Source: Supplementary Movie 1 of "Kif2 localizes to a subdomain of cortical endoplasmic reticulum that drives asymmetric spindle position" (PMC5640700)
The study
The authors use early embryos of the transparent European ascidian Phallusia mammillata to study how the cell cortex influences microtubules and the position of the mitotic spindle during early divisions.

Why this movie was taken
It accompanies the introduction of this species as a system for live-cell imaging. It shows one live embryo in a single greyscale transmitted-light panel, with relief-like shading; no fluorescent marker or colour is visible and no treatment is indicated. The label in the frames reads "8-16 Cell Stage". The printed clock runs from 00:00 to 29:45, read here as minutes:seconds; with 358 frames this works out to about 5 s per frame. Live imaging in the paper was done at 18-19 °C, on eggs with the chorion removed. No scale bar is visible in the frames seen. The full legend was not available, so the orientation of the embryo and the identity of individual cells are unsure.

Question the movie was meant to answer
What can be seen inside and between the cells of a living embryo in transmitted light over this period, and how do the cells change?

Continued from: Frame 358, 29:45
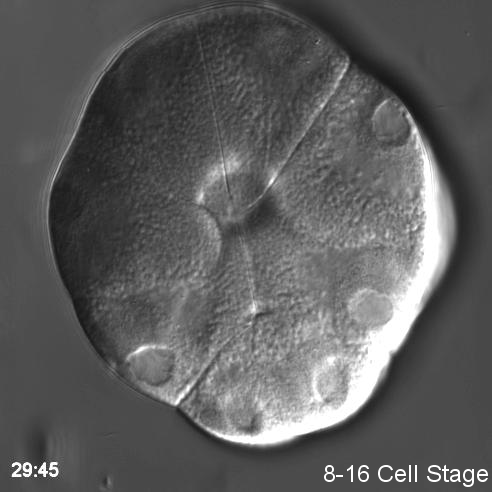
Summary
Four of the eight blastomeres lie in this plane: two coarser-grained and two finer-grained. The pattern matches the paper's labelled vegetal views of this division, so the finer-grained pair is very probably posterior. Microtubules build asters and spindles, whose position tells the actomyosin cortex where to furrow. The finer-grained pair is in interphase at first, with nuclear edges clear by 04:15. Its envelopes very probably break down around 07:20. Bipolar spindles then form as mirror images, each with one pole toward the midline cleft (10:40–11:20). Furrows appear by about 14:30 and cut inward until about 18:55, leaving two small daughters beside the midline. This unequal division fits attraction by a centrosome-attracting body, known in ascidians but not seen here. The coarser-grained pair furrows from about 15:35–16:10, and ingression looks nearly complete by 21:50. A nucleus starts to re-form in one small daughter from about 17:35, between furrow and aster, and has a crisp edge by 19:45; others follow and swell, and the asters fade. From about 23:00 the clefts fill and contacts lengthen, probably as cortical tension falls and adhesion spreads. The embryo ends in interphase at 29:45.

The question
The movie answers the question partly. Without labels, living cells reveal granule texture, nuclei, aster rays, furrows and contacts, and a full passage from interphase through division to interphase. Asters and the off-centre pole are clear at 10:40, unequal furrowing at 16:45, and the deeply furrowed coarser-grained pair and rounded small daughters at 19:20. Re-formed nuclei and the smoothed outline are clear at 29:45. Chromosomes, centrosomes and the centrosome-attracting body are not resolved, so anaphase onset and abscission cannot be timed. Focus and framing change repeatedly, and the other four starting cells are not followed. The movie shows where spindles and furrows form, but cannot establish that the cortex positions them. In the paper's fluorescent Movie 7, Kif2 marks the cortex on both sides of the posterior cleft, and one pole of each posterior spindle lies close to it.

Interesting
First, the finer-grained pair furrows about a minute or more before the coarser-grained pair. The paper's Movie 7 shows a similar lag of about a minute in another embryo, with all four spindles lying in the plane, so an oblique furrow is a less likely explanation. I am fairly sure of the order, unsure of the cause: it could be lineage-specific timing, or a pole close to the cortex signalling sooner. Imaging histones in three dimensions would time anaphase in every cell and separate these.

Second, the large posterior daughters keep asters through most of furrow ingression, with coarse granules in a row near the coarser-grained neighbours and finer cytoplasm on the aster side (19:20). Asters may sort organelles, or the boundary may mark inherited myoplasm. I am fairly sure of the pattern, unsure of the cause. Labelling mitochondria and microtubules, then briefly depolymerising microtubules, would separate these.

Third, cells round up and later flatten together, yet a central space persists to 29:45. Contacts may seal from the outside while a small cavity stays open. I am fairly sure of the flattening, less of the cavity, which could be a tilted contact. Membrane-labelled z-stacks would test the cavity, and cortical tension measurements or myosin inhibition after cytokinesis would test the flattening.

